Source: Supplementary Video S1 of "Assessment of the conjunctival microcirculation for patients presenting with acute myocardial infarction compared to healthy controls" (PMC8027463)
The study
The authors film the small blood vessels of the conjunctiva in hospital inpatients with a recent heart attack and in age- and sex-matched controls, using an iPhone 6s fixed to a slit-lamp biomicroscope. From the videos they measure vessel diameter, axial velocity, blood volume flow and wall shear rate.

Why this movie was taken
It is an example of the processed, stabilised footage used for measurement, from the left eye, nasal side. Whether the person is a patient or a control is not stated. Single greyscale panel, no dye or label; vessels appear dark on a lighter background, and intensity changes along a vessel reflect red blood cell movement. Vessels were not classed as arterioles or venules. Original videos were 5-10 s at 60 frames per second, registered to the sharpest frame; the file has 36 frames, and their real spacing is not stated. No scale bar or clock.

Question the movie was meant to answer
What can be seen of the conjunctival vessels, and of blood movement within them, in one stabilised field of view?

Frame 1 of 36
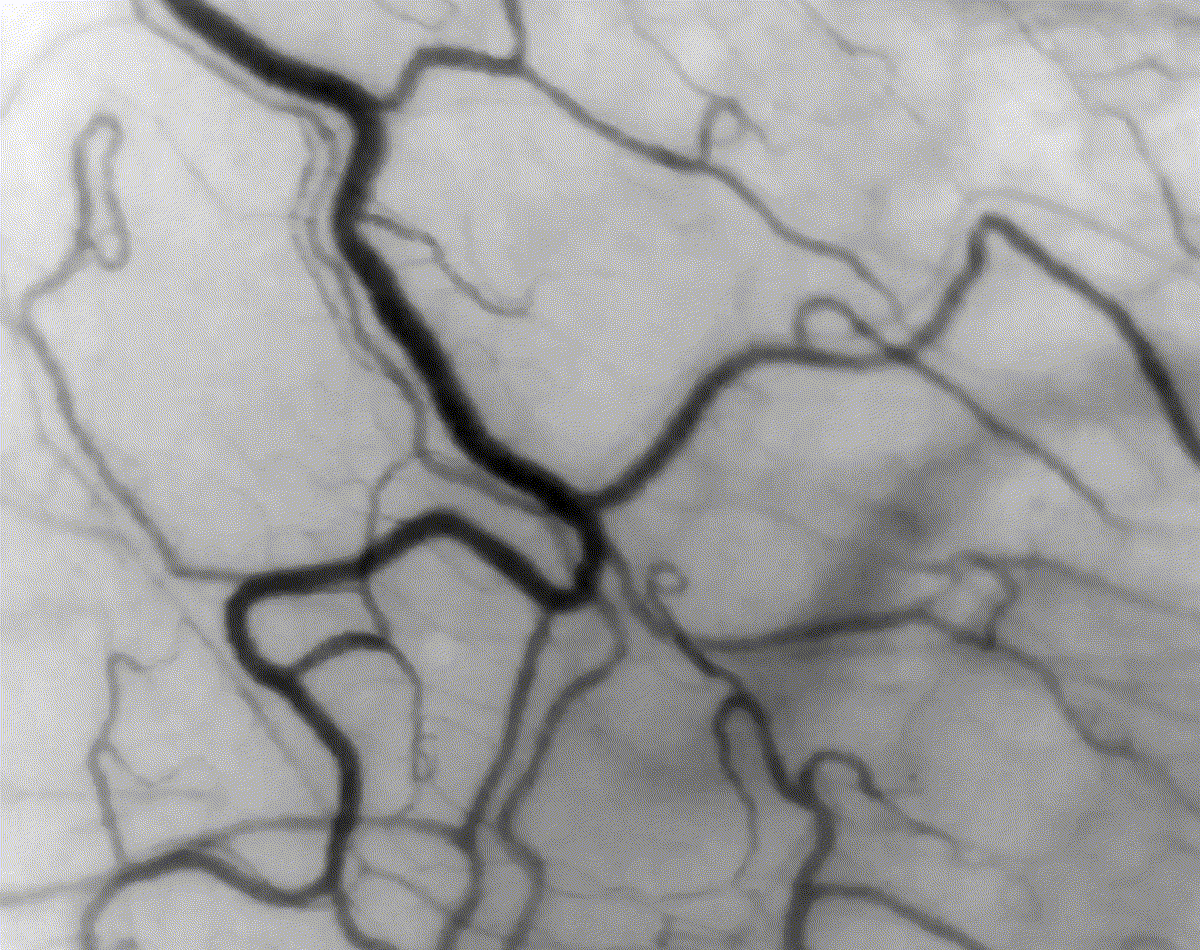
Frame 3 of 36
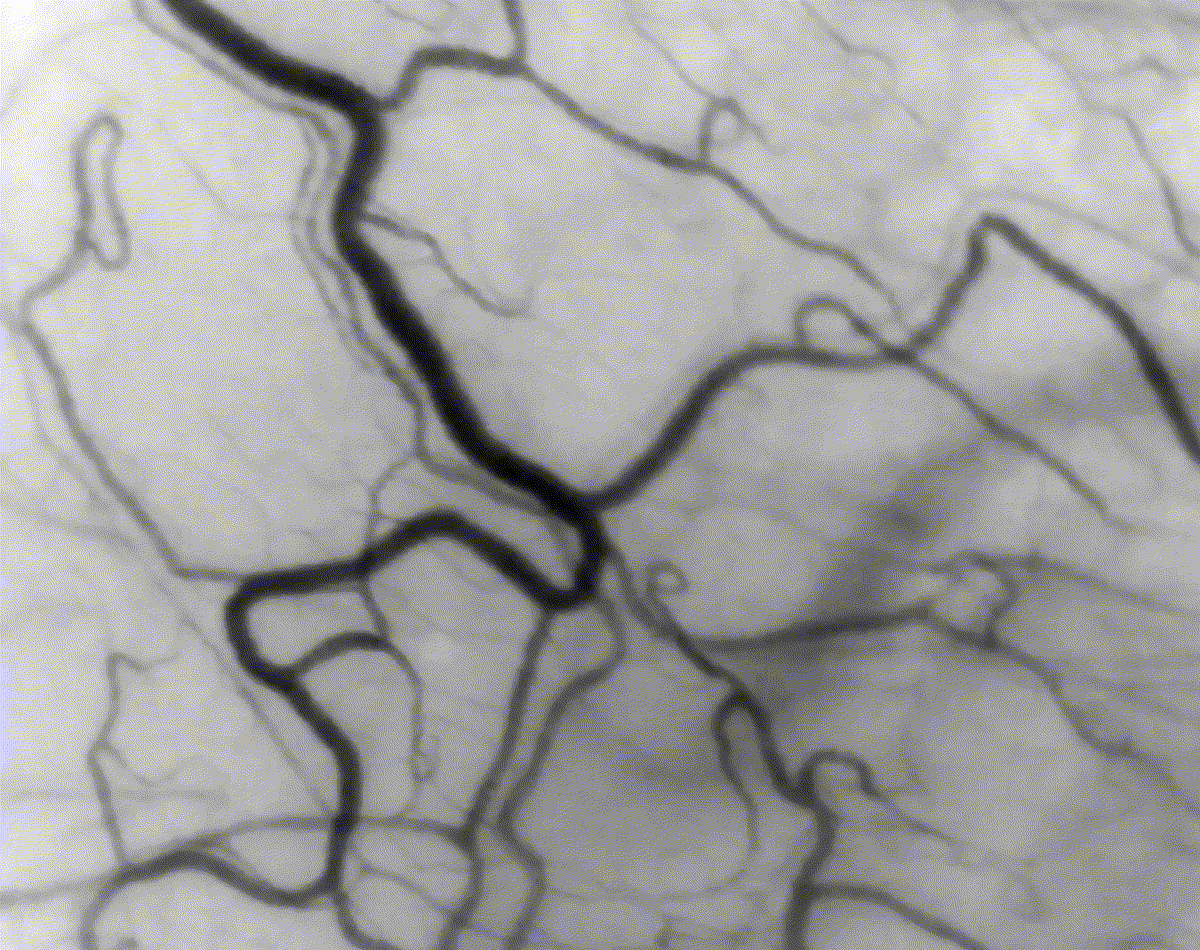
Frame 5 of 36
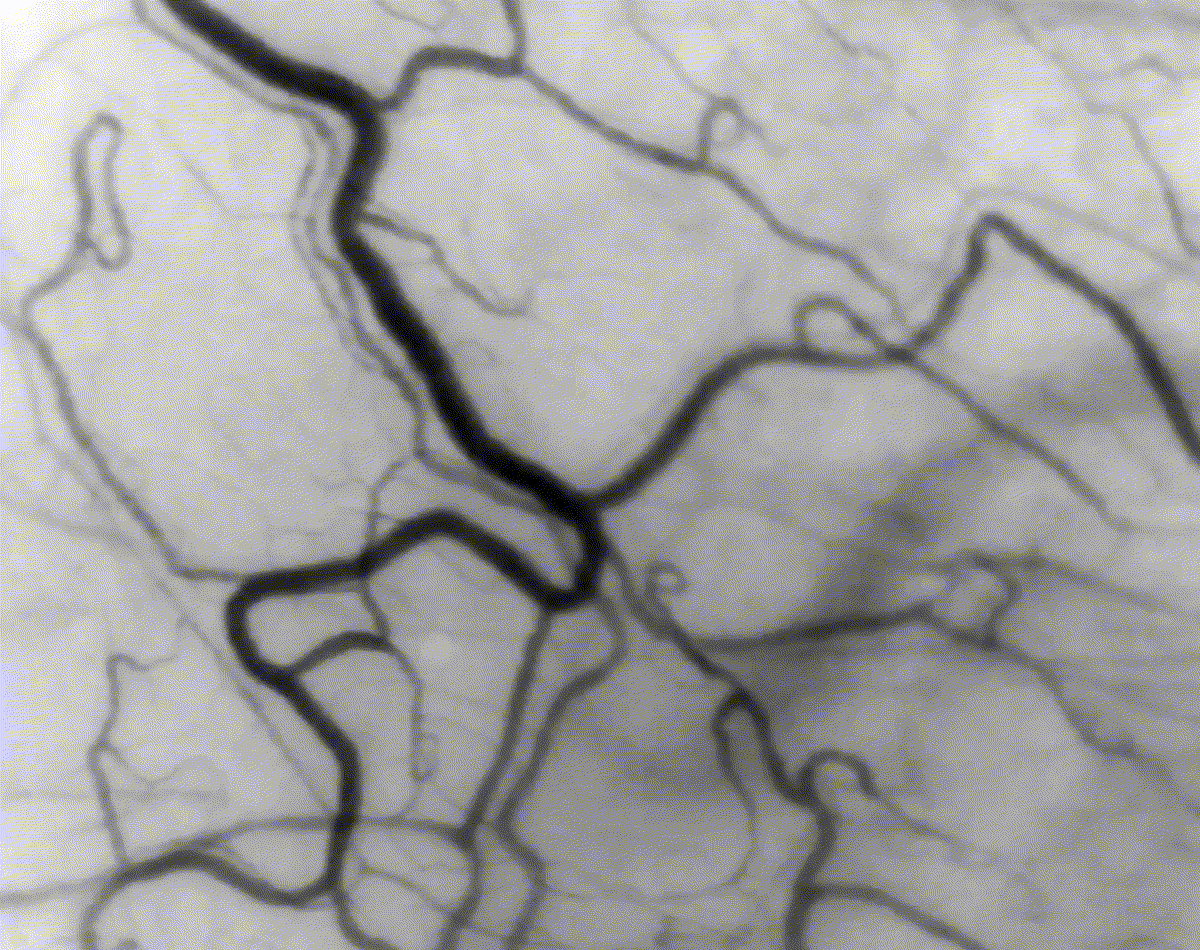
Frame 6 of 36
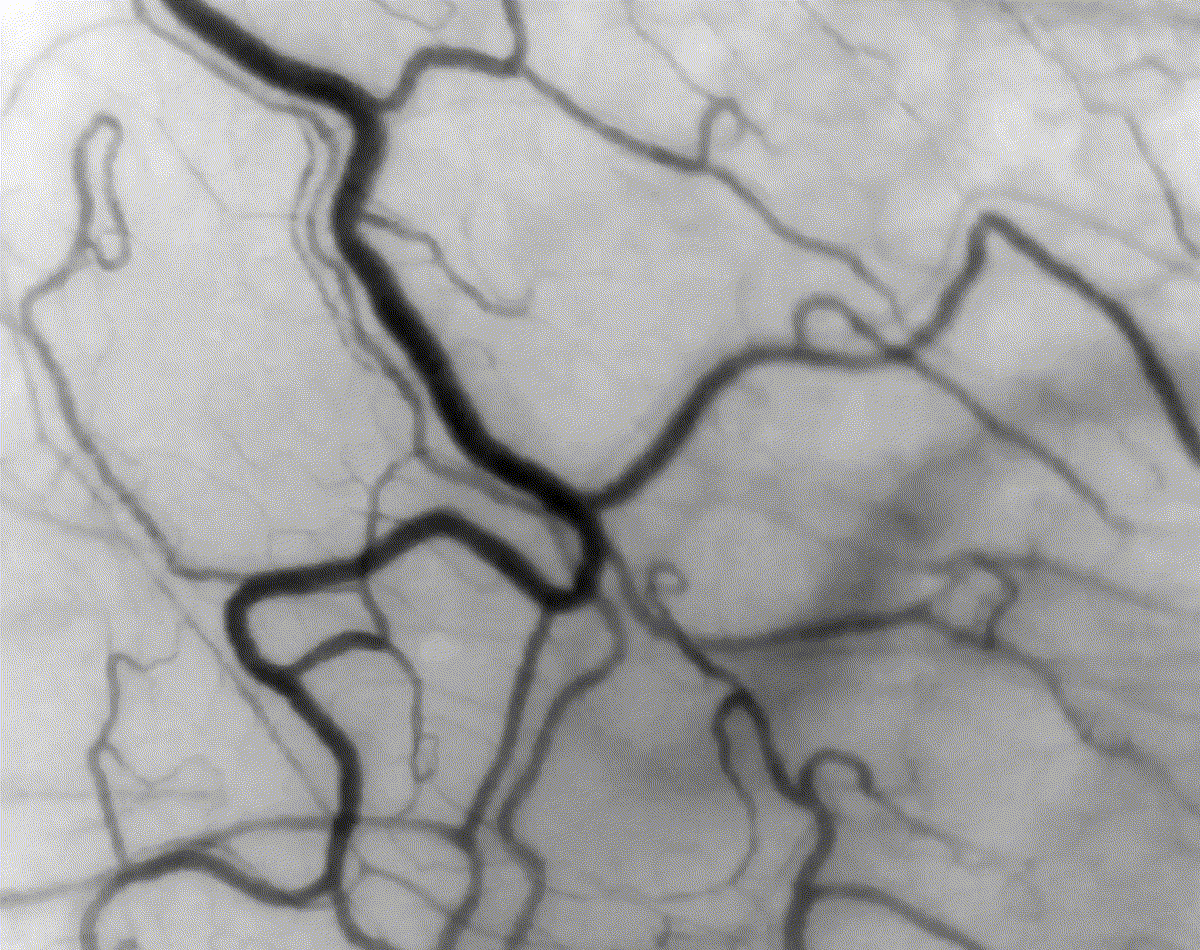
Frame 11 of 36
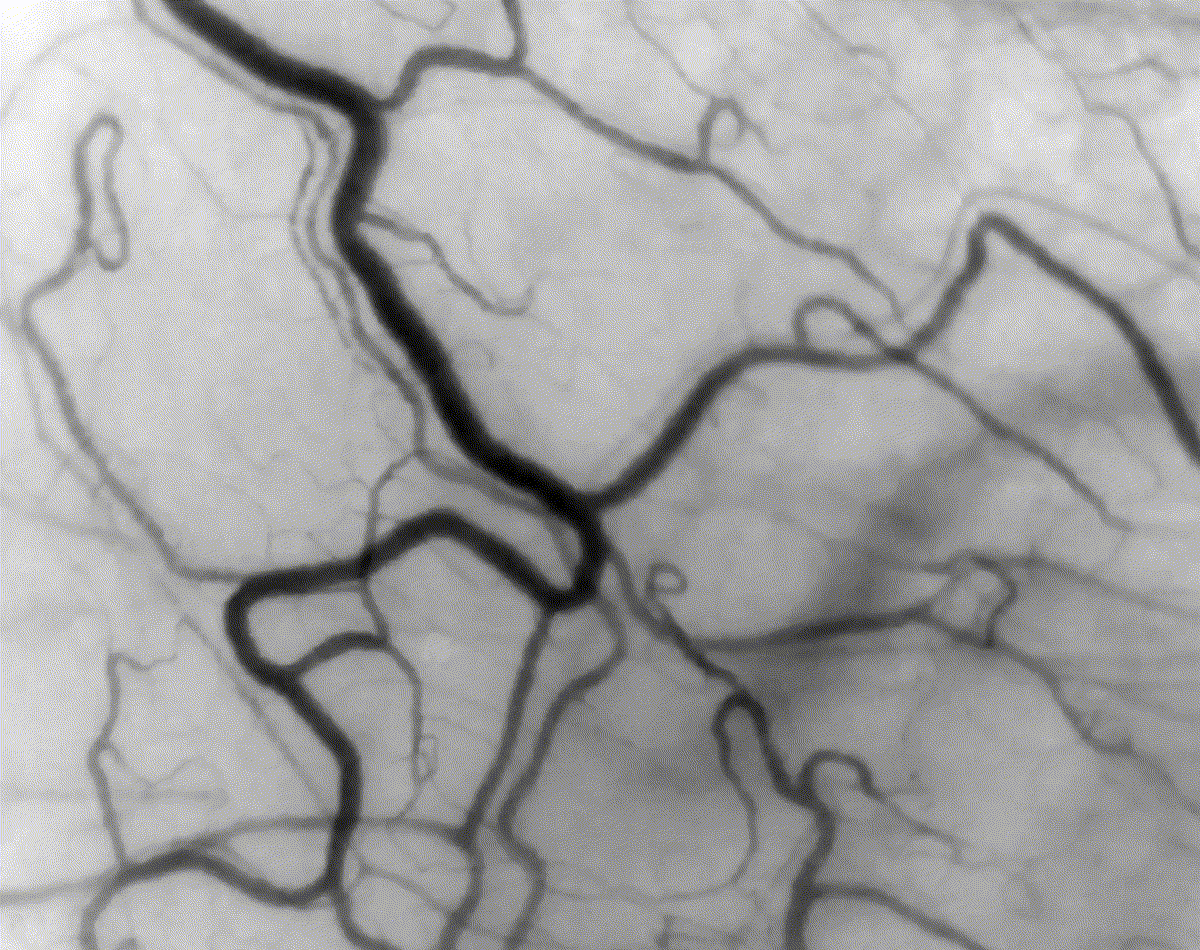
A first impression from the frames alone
Possible short arteriole-to-venule path crossing its own collecting venule. Seen in frames: the strand's pattern keeps its direction and pace across the dark spot on the venule, then enters the short branch, which drains back into the same venule. A second fine vessel joins the short branch from below. Established: flow divides in arterioles and converges in venules, and short connections can bypass much of a capillary bed. Inference: if the companion is arteriolar, some of its blood reaches the venule through one visible vessel. The strand may itself be an exchange capillary, so calling it a shunt is not yet justified.

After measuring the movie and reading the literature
Fine vessel crosses a vein, then joins it
In one movie of a healthy person's eye, a fine vessel that branches from a possible small-artery line appears to pass across a vein without joining it, meets other fine vessels and then empties into that same vein; this looks like ordinary drainage, and a shunt was not shown.

Three needed tests did not succeed. No blood pattern could be followed across the venule, though the same test was weak on unbroken vessels. The direction of flow in the vessel presumed to supply the feeder could not be read. Bypass of exchange cannot be tested without oximetry, scale or clock. So this is one path in one movie, and the shunt idea stays unproven.

What is seen: frames are registered within 0.1 px, and 9 of 10 traced segments gave a direction whose interval excludes zero. Blood reaches the strand's origin at about 8 px/frame and leaves both up the companion and down the strand. Divergence is the rule used elsewhere to call a conjunctival vessel an arteriole. The companion also receives blood from its top, and the streams meet part-way. A doubly fed arcade fits; so might a venular plexus with an outlet I did not find.

The strand continues in the same direction beyond the venule, but "same pace" is loose: about 7 px/frame before and 9 after, with windows on the spot reading only 3-4. The short branch flows to the venule at 7, and a second fine vessel joins it from below at 6.

At the dark spot I compared added darkness with that of the smaller vessel. The spot scored 1.98, three other crossings 0.66-1.18, and six junctions 0.42 or less; the extra darkness was present at 14 of 14 points from edge to edge. This favours overlap. It is not perfect: the spot is darker than simple addition predicts, three junctions were poorly sampled, and raw darkening overlaps between the classes.

The first reader missed a faint vessel leaving the lower edge of the venule and meeting the strand just below the crossing. It reads 4 px/frame toward the strand, above all 15 controls (-3 to 3), but 4 of those read 2-3 and one venule edge had equal forward bias. It may carry blood from the left-hand vessel, so the lower strand may not be a private channel.

The best reading is a capillary or precapillary branch crossing a venule and draining through a post-capillary venule (about 70%). The paper did not classify vessels, none of its three figures shows this field, and its supplement calls the subject a healthy control; Supplementary Figure 1 images could not be opened. A review calls this bed rich in anastomoses, so only one example of an expected kind is added.

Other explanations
1. Two vessels meet at the spot: the upper strand drains there, and the lower strand is the continuation of the left-hand vessel. About 13%. For: the left vessel flows to the venule; the venule is locally darker at x=260-290 and its lower skirt is wide at x=320-350; slow motion continues along the line; tracking across the spot failed. Against: 14 of 14 points along the strand's line are darker than the venule beside it, and the normalised excess exceeds all 6 junctions. A mixed state, in which the strand crosses and the left vessel also contributes, is plausible and compatible with the best explanation, but the faint vessel's motion does not prove it.
2. True junction with venule blood feeding the lower strand: about 3%. Against: same density evidence.
3. Companion is venular, so this is a venule-to-venule path: about 20%, overlapping with the others. For: missing supplier direction and the meeting streams. Against: diverging feeder.
4. Functional shunt or thoroughfare channel: about 7%. Topology allows it; nothing measured supports bypass.
5. Registration or dither artefact: under 2%. Drift within 0.1 px; streak correlations 0.42-0.55 for most of the path against frame-shuffle 99% values of 0.10-0.14.

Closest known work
Nearest opened: PMC5384077 (passages), which classes conjunctival arterioles and venules by whether flow diverges or collects. Same: organ, kind of imaging and rule. Different: the passages trace no route that crosses its own collecting venule. What is left as new is only this one traced route, itself of an expected kind: PMC9441399 (passages) says the bulbar conjunctival bed is rich in branches and anastomoses. Also opened: PMC6451216, venule speed, no topology; PMC6528339, search words returned reference titles only; PMC9023476, related smartphone study, nothing on crossings or shunts found. Searches on conjunctival arteriovenous connections, oximetry and functional shunting found no closer match; older anatomical literature is mostly outside this collection.

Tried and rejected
Automatic tracing doubled back on the companion and jumped onto the venule; retraced by hand. Lag and texture matching across the venule were uninformative; one branch row returned nan and is unused. Supplier flow unreadable. A flux rise below the crossing (slightly wider, denser, faster) is not claimed because speed intervals overlap. The faint vessel's motion is downgraded to suggestive: with 15 control lines instead of 2, venule-edge leakage can give similar bias. The outer companion strand showed only stationary texture. Raw intensity at crossings and junctions overlaps; only the normalised comparison separates them, and three junctions have poor side samples.

